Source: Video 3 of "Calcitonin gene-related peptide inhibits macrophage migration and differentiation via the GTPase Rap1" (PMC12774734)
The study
The authors ask whether calcitonin gene-related peptide (CGRP), a neuropeptide released by sensory neurons, affects macrophage movement and osteoclast/odontoclast formation, using cultured mouse bone marrow-derived macrophages (BMMs) and a rat tooth replantation model.

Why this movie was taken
It is one of three live-imaging movies of the CGRP group (Videos 1-3); Videos 4-5 show the control group. The live imaging accompanies fixed-cell staining of F-actin and vinculin. BMMs come from C57BL/6J mice and are grown with M-CSF; CGRP in the culture experiments is 10⁻⁸ mol/L. The image is greyscale; no fluorescent marker is mentioned and the imaging method is not stated. The white box marks the magnified area; it appears to be an enlarged view laid over the wider field, so structures need not continue across its border. The red arrow was added by the authors to mark a BMM of interest. The legend says "20-second" imaging, but it is unclear whether this is real time or playback length. There is no clock or scale bar; frame interval unknown.

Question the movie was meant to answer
How do the shape, protrusions and position of CGRP-treated macrophages behave over time?

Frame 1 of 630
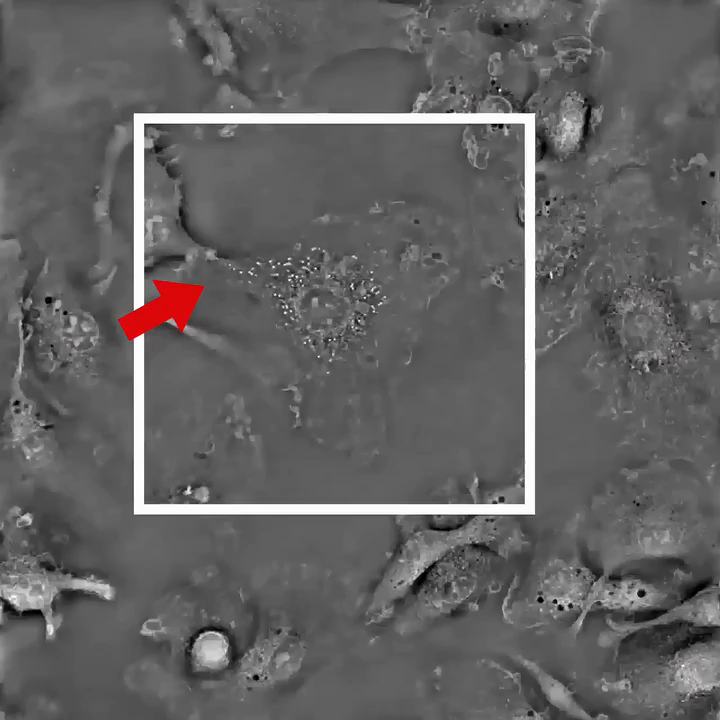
These are macrophages grown from mouse bone marrow with M-CSF, which sustains their survival and stimulates spreading and motility. Macrophages generally crawl by pushing out actin-driven lamellipodia and filopodia, gripping the surface through podosomes and other vinculin-containing adhesions, then pulling in the rear with myosin. CGRP acts through the CLR/RAMP1 receptor, which in other work mainly raises cAMP; PKA and Rho-family GTPases could carry that signal to actin and adhesion. The movie asks whether treated cells protrude, hold their shape or travel.

At the start the population is mixed: some cells are broad and thin, others are elongated or branched, and one is compact and round, so it is probably weakly attached. In the enlarged view, a very flat cell keeps its nucleus inside a ring of small, strongly contrasting granules, probably endosomes, lysosomes or lipid droplets, though nothing labels them. Some granules line up toward the neighbour near the arrow, suggesting a thin cytoplasmic extension there. That neighbour's smoothly concave edge tapers to a narrow tip, as expected of a membrane under tension between anchored points. Whether the two cells touch or merely overlap is unclear, and one frame cannot tell an advancing process from a retracting one.

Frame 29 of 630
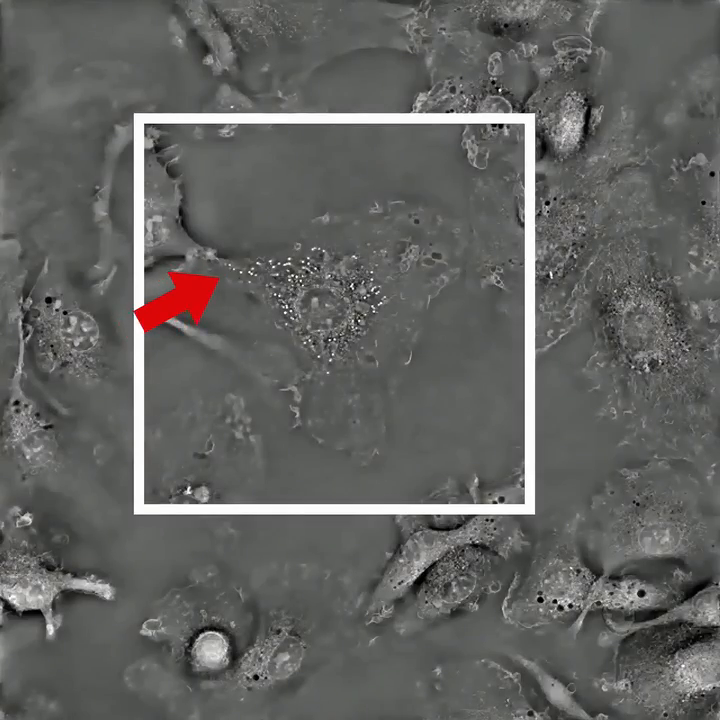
The macrophages do not visibly change over this interval: the flat cell keeps its outline, and its neighbour keeps the same concave edge and narrow tip. Only the authors' arrow moves, and the finer texture now visible in several cells is probably video compression settling, not new ruffling or granules.

Even the granules around the nucleus, and the row leading toward the neighbour's tip, hold their positions. In living macrophages, endosomes and lysosomes usually jiggle or are carried along microtubules within seconds, so stillness this complete suggests that very little time has passed, or that the opening image is being held while the arrow points out the cell. It therefore should not be read as CGRP stabilising adhesions or halting migration. The arrow draws attention to the junction between the granule row and the neighbour's tip, but contact and overlap remain equally possible there.

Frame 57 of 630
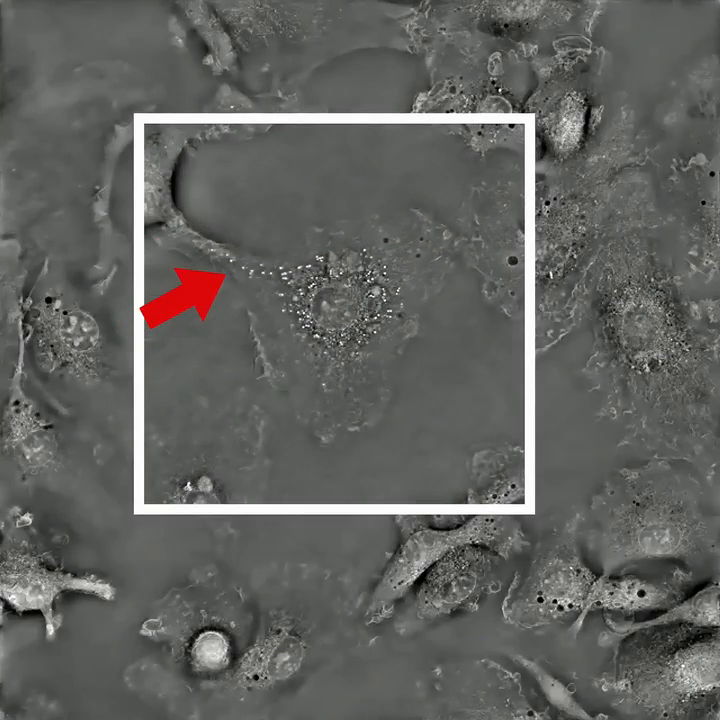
The flat macrophage has remodelled its edge while keeping its link with the neighbour. Its nucleus and granule ring sit slightly farther from that neighbour, and the link is now a longer strand with bright granules strung along it. A smooth, deep arc runs from the neighbour's body along the strand, as expected if actomyosin tension pulls the membrane taut between adhesions. The granules suggest that the flat cell's cytoplasm reaches into the strand, probably along microtubules, which favours close contact but does not show fusion.

Below the strand, the flat cell's ruffled margin appears to lie closer to the neighbour, probably through lamellar spreading, while the slender process that crossed there is gone, by retraction or movement out of view. On the far side, the curled ruffles have largely flattened.

All this appears in one step followed by a held image, supporting the earlier suspicion of a frozen opening, so speeds cannot be judged. Cells outside the enlarged view form an unchanged backdrop and cannot be called immobile.

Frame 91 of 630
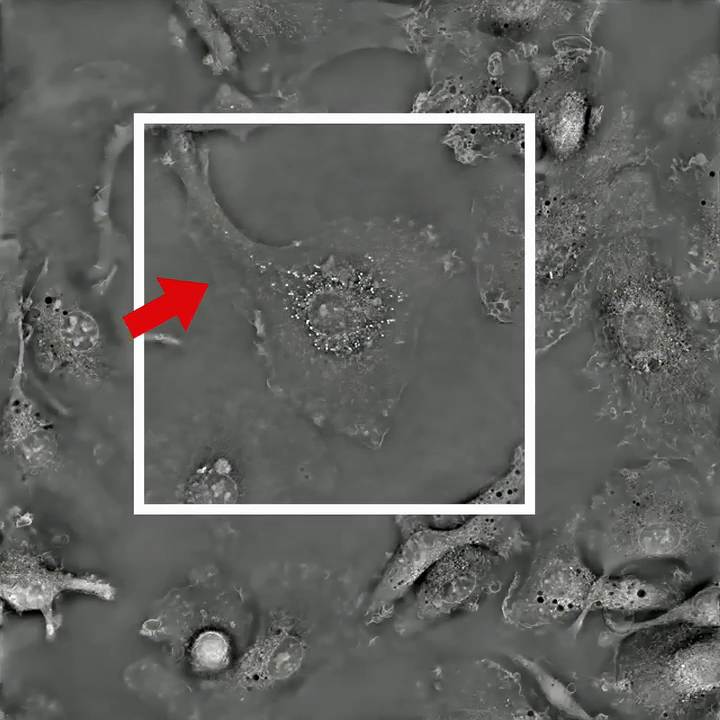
The flat macrophage stays near its place but remains tethered by a long process, as its neighbour's body is drawn out of the enlarged view. The process first broadens, then becomes a smooth strand that widens into the flat cell's cytoplasm and ends in small spiky tufts. This suggests that much of what I called the neighbour's tapered tip belongs to the flat cell itself. It could be an anchored process stretched between the cells, or a tail not yet released; continuity with the neighbour remains unproven.

Most bright granules have left the strand and lie closer to the nucleus, probably carried inward by dynein along microtubules, although loss of focus could hide some. The opposite margin now stands out as a broad lamella, where a spiky tuft appeared and then disappeared, consistent with local actin turnover. The nucleus shifts only slightly, so the flat cell is remodelling more than travelling.

The macrophage below does travel. Its nucleus comes into view, together with a round body and a bright inclusion lying against it that were already at the edge in the first image. Whether CGRP causes any of this requires the control movies.

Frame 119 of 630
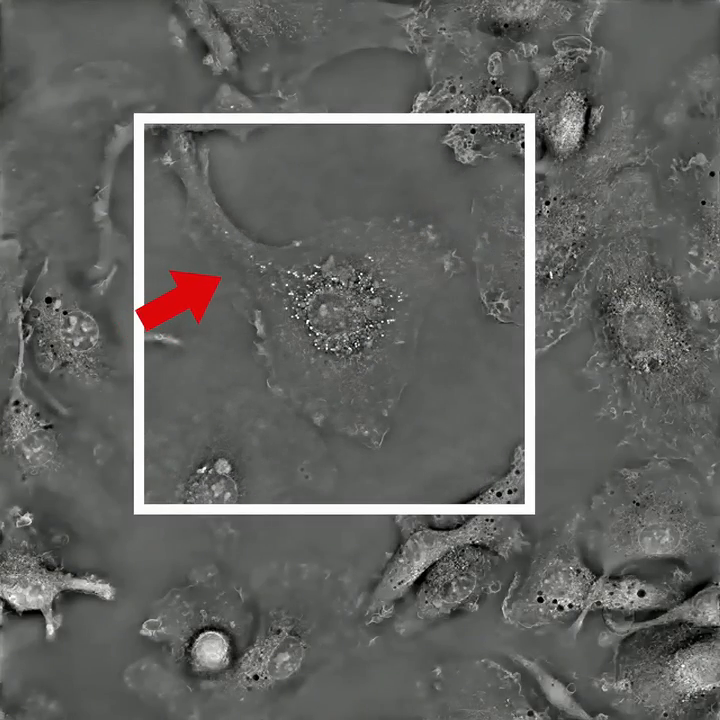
The flat macrophage shows no visible change here: its nucleus, granule ring, lamella and long process all keep their positions while only the authors' arrow shifts toward the base of the process. Even the few granules left in the process stay put, so this is most likely another held image, and it says nothing about whether the process is stable or how long the cell keeps it.

The still view does clarify the cell's architecture. The process broadens smoothly into the cytoplasm beside the nucleus, supporting the reading that it belongs to this cell. Its concave edge ends at a small, high-contrast point on the cell margin, where an adhesion probably holds the membrane against contractile tension, although without vinculin labelling that remains a guess. Whether the process is a persistent protrusion or an unreleased tail can only be judged once the cell moves again.

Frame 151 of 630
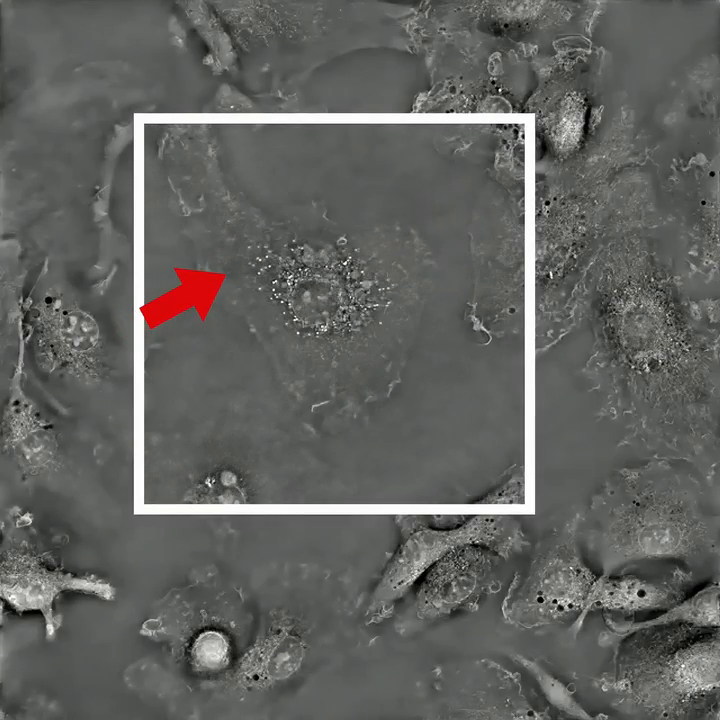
The flat macrophage keeps its long process and begins to shift its body toward it. The nucleus moves slightly toward the process base, bright granules gather on that side, and the opposite lamella changes from a pointed to a blunt, then a ruffled, shorter margin. The lower macrophage, whose nucleus and round body are partly in view, stays put during the later shift, so field drift is an unlikely cause.

The process itself grows broader and fainter, its taut concave edge softens, and ruffles line its outer part. This probably means it is spreading as a thin lamella, with Rac- and Arp2/3-driven actin growth replacing a stretched shape. That favours a protrusion the cell follows over an unreleased tail, though relaxation after losing an adhesion could look similar. Another macrophage extends a lobed protrusion into the enlarged view and then withdraws it, so protrusion lifetimes differ between cells.

The changes come in two jumps separated by a held image, so the stillness between them carries no biological meaning.

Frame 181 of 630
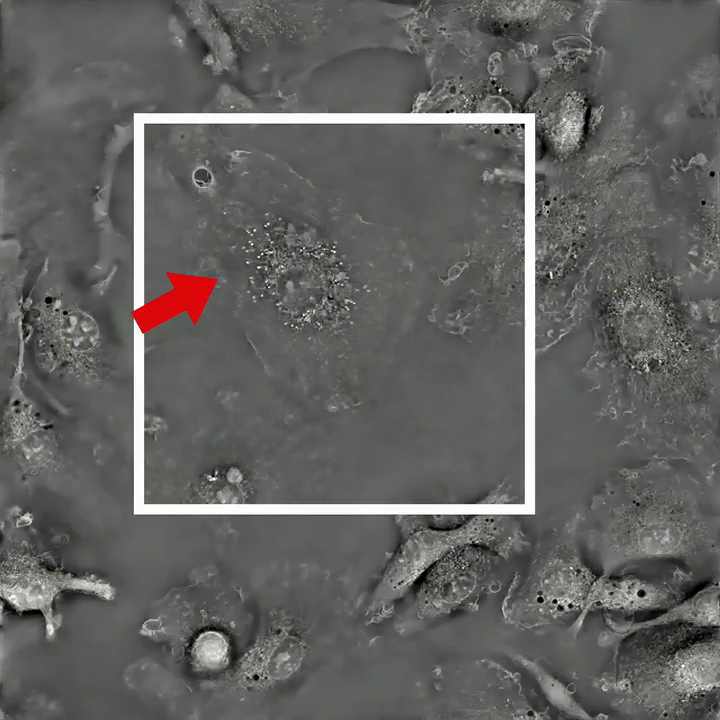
The flat macrophage has turned its long process into a broad front and is moving its body in behind it. The concave edge beside the process has filled out into a wide, gently convex lamella, as expected if branched actin growth has spread sideways between old anchor points. The nucleus and granule ring shift modestly the same way, while the lower macrophage stays almost in place. This further weakens the idea that the process was an unreleased tail.

Granules on the far side have drawn in, making the cluster clearly elongated along the direction of the shift, about 1.4 times as long as wide. The opposite lamella has narrowed, with a straight fold along one side and a small tuft at its end, probably where myosin contraction is pulling in a rear still held by adhesions.

A ring-like body has appeared near the front, with one large dark compartment and smaller ones against its rim. It may be a macropinosome closing from a ruffle, since M-CSF stimulates macropinocytosis in mouse myeloid progenitors and monocytes [PMC12120055], but debris lying on the cell is possible. A neighbour's ruffled margin has also advanced into view. Everything changed in one jump after a held image, so speed remains unknown.

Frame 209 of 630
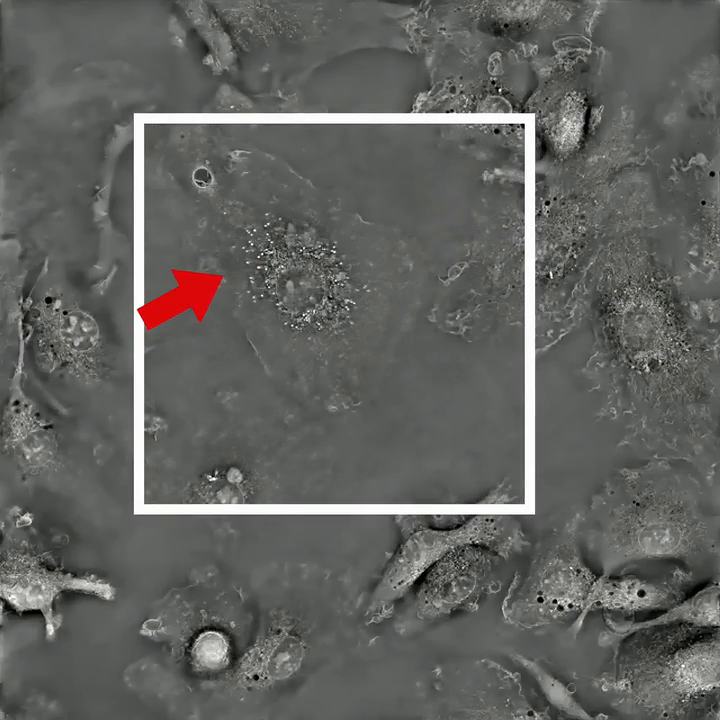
The flat macrophage does not visibly change over this interval: its broad front, nucleus, elongated granule cluster and narrowed rear with its straight fold and tuft all stay in place while only the authors' arrow moves. Even the small granules at the edge of the cluster keep their arrangement, so this is most likely another held image. It cannot show that the cell has paused or that CGRP has stabilised its new shape.

The ring-like body near the front is unchanged too, which leaves its identity open. A macropinosome would be expected to move inward and shrink or fuse with endosomes, whereas debris would stay outside unless the cell engulfed it, so the next real time point could help separate them. The arrow now points to the thin margin beside the granule cluster, where the cell's edge is too faint to trace. Whether the rear releases and the body keeps following the front also remains untested.

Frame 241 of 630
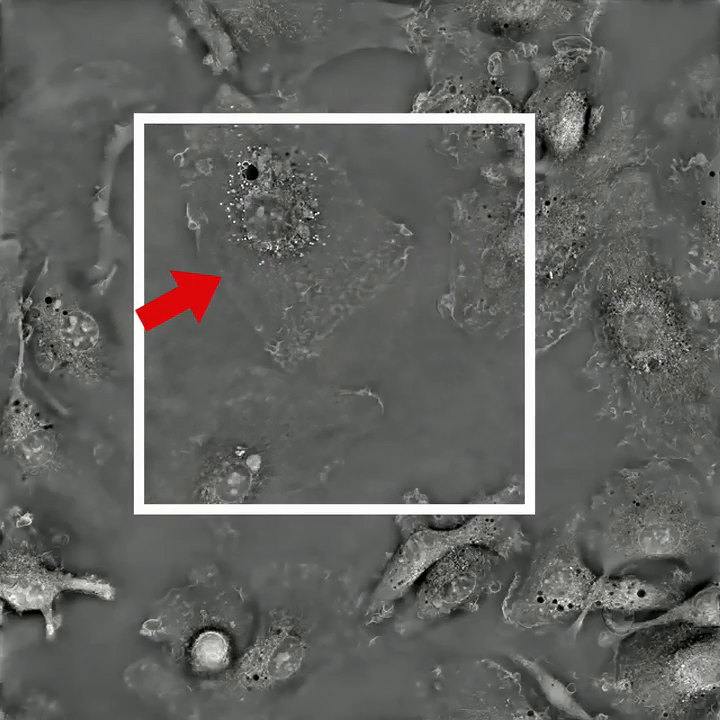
The flat macrophage now travels as well as remodels: its nucleus and granules advance toward the former process by about one and a half nuclear diameters over two jumps separated by a held image. The lower macrophage shifts much less, so drift cannot explain most of this.

The rear does not simply retract as I suggested. It spreads into a broad, ruffled arc, then becomes an angular sheet with a nearly straight edge between tufted corners. Actin-driven ruffling probably formed the arc, and tension between adhesions may have straightened it. A large sheet still trails the advancing nucleus, so body movement and rear release are only loosely coupled.

The ring-like body appears to become a vacuole beside the nucleus. Its large dark compartment, with smaller ones against the rim, lies closer to the nucleus after each jump and ends among the granules as a dark vacuole of similar size, still with small satellites. This fits a macropinosome or phagosome carried inward, although the gaps between images leave replacement by another vacuole possible. Separate small dark vacuoles also appear among the granules. The lower macrophage extends a ruffled lamella toward this cell, then its margin changes again, without proving contact.

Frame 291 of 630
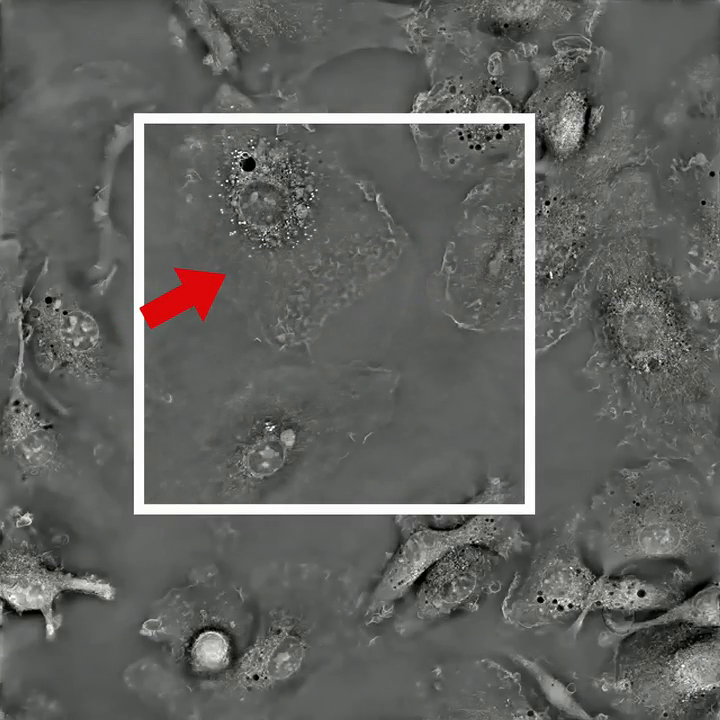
The lower neighbour now does most of the travelling: its nucleus advances by about a nuclear diameter, moving obliquely toward the flat macrophage's trailing sheet rather than straight at it. The curled ruffle at its margin is replaced by a broad, faint lamella with an angular corner. As in the flat cell earlier, protrusion came first and the body followed, probably as adhesions in the new lamella gave myosin something to pull against.

The flat macrophage shifts only slightly farther forward. Its trailing sheet withdraws at the corner nearest the neighbour, while another edge gains a long ruffle, so rear release is local and incomplete. The withdrawal could reflect contractility, or contact repulsion as the neighbour closes in, but a narrow gap seems to remain. Fine, curled texture fills the sheet, perhaps dorsal ruffles or membrane folds; podosomes cannot be identified without labelling.

The large vacuole persists beside the nucleus. The macrophage on the other side rounds off the ruffled margin of a lamella it had already spread. All this comes in one jump between held images.

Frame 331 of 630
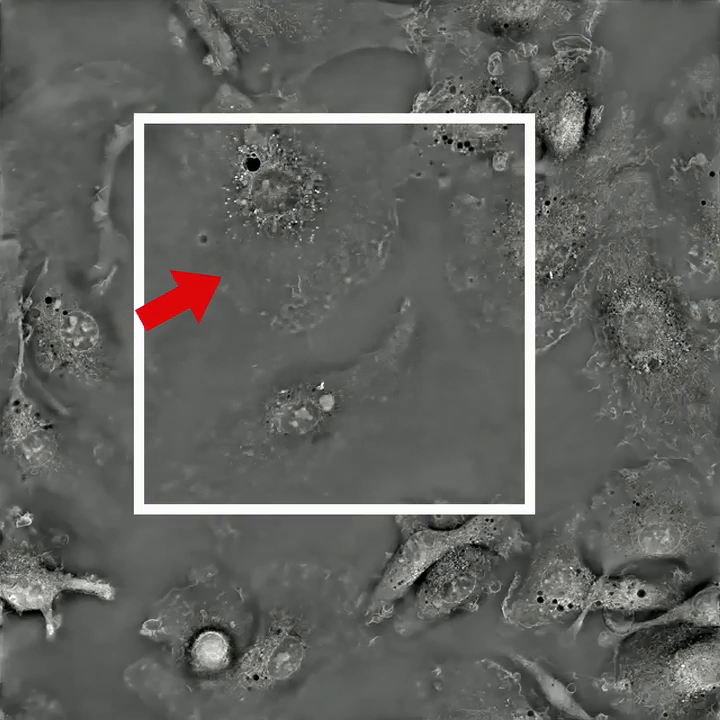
The lower neighbour polarises as it travels: its broad lamella condenses into a single arm, first blunt and tufted, then smoother and tapered with a concave edge, while its nucleus advances toward the arm's base. Rac-driven actin growth is probably now confined to the tip, with myosin drawing in the flanks. The arm runs alongside the flat macrophage rather than onto it, and a gap remains. That fits contact avoidance, but touching is never seen, so the cell may simply be following its own polarity.

The flat macrophage's trailing sheet first rounds into ruffled lobes, then draws in slightly. Its long edge ruffle shortens, but a band of short, curled ridges persists along the margin, so this relief could be dorsal ruffles, membrane folds or retraction wrinkles. The nucleus shifts sideways past the persistent vacuole, so the organelles do not move as one block. A small round body appears near the cell's margin, either a vesicle or debris.

The macrophage on the other side loses its smooth rounded rim and pulls back in the first jump; in the second, only thin, ruffled patches reach out again. Two jumps around a held image carry all this.

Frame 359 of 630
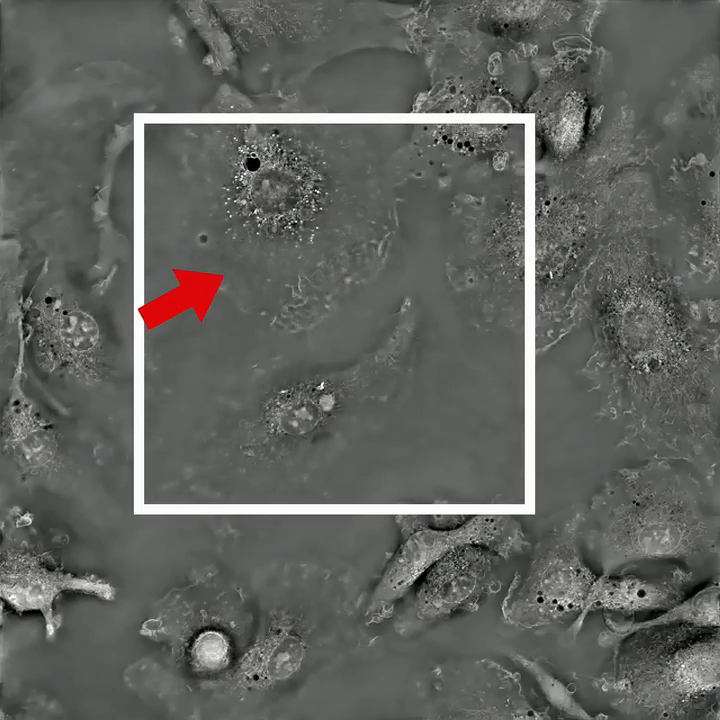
The macrophages do not visibly change over this interval. The flat cell's nucleus, granule ring and vacuole stay in place, as does the lower neighbour's tapered arm, and only the authors' arrow shifts slightly. Because even the small granules are still, this is probably another held image, so it says nothing about whether the arm or the trailing sheet is stable under CGRP.

The flat cell's trailing sheet still carries its dense band of short, curled ridges along the margin, which become clearer as the video compression settles. Dorsal ruffles, membrane folds and retraction wrinkles all remain possible, because only turnover between real images could separate them. A gap still separates this margin from the neighbour's arm, so contact remains unproven. The small round body beside the flat cell has not moved, leaving vesicle and debris equally possible.

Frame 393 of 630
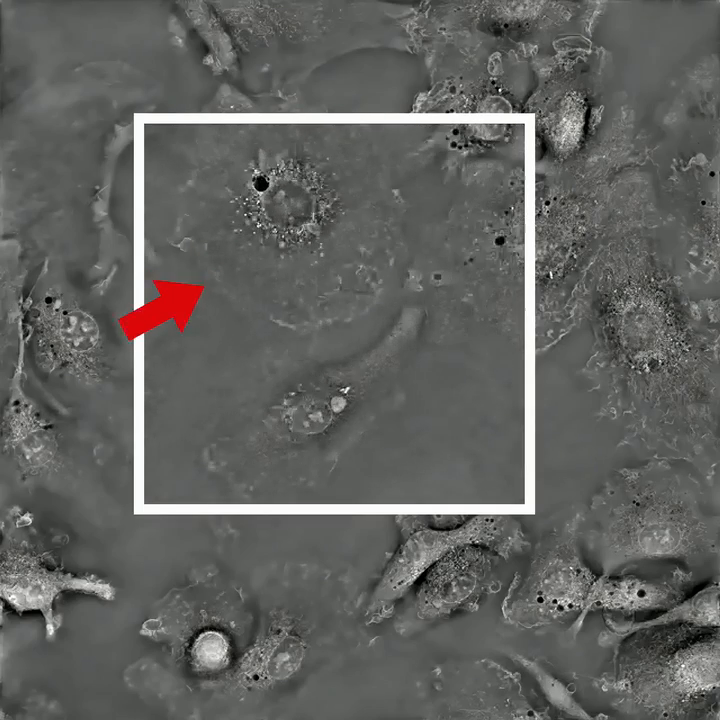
The flat macrophage steps back: its nucleus, granule ring and large vacuole move toward the sheet I had called trailing, by under half a nuclear diameter, a small fraction of the distance it had gained. The lower neighbour's nucleus shifts mainly along its arm, so shared drift cannot explain all of this. The sheet's margin rounds into a smooth arc, and the dense band of ridges gives way to a thin line along the edge and a patch of curled ridges inside it, probably as folded membrane is partly flattened by renewed spreading. The cell's polarity is weak enough to shift, as expected when no single Rac-driven front dominates.

The lower neighbour keeps its arm but blunts the tip, where a bright ruffle appears and then changes to a smaller patch, while a faint ruffled lamella opens behind its nucleus. The macrophage on the other side spreads again toward that tip, with vacuoles entering its exposed part. Contact is possible there but unresolved.

The small round body is no longer recognisable, so its identity stays open. Two jumps around a held image carry all this.

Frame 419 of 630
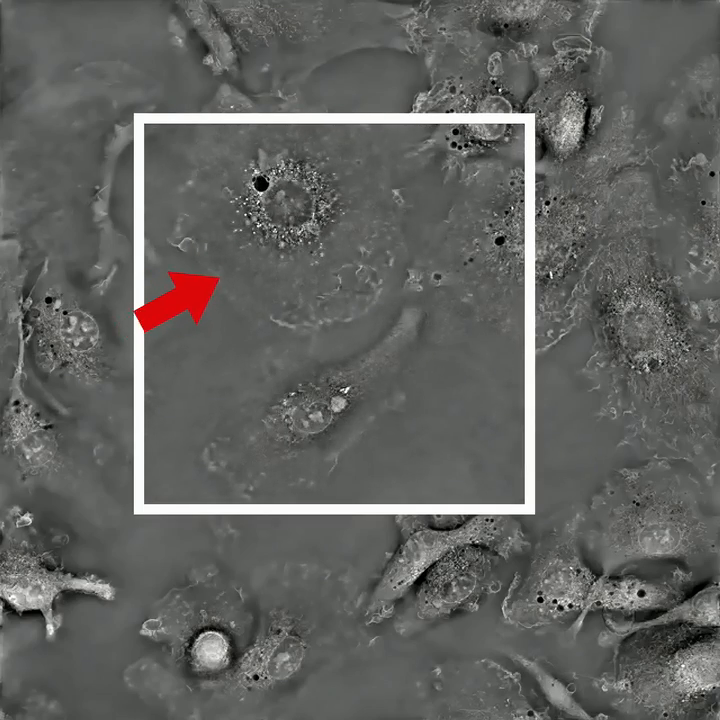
The macrophages do not visibly change here: the flat cell's nucleus, granule ring and vacuole, and the lower neighbour's blunt arm, all stay in place while only the authors' arrow moves. Even the fine granules are still, so this is most likely another held image and says nothing about whether the flat cell has settled after stepping back.

The still view does support weak polarity in the flat macrophage. Its granules now surround the nucleus almost evenly, about 1.1 times as long as wide, unlike the elongated cluster, about 1.4 times, seen when its body was following the broad front. Such a ring would be expected if microtubules radiate in all directions and dynein gathers endosomes and lysosomes centrally, though neither is labelled.

The patch of curled ridges lies just inside the sheet's rounded margin, on the side toward the neighbour's arm tip. These could be dorsal ruffles or leftover folds; only renewed movement could separate them.

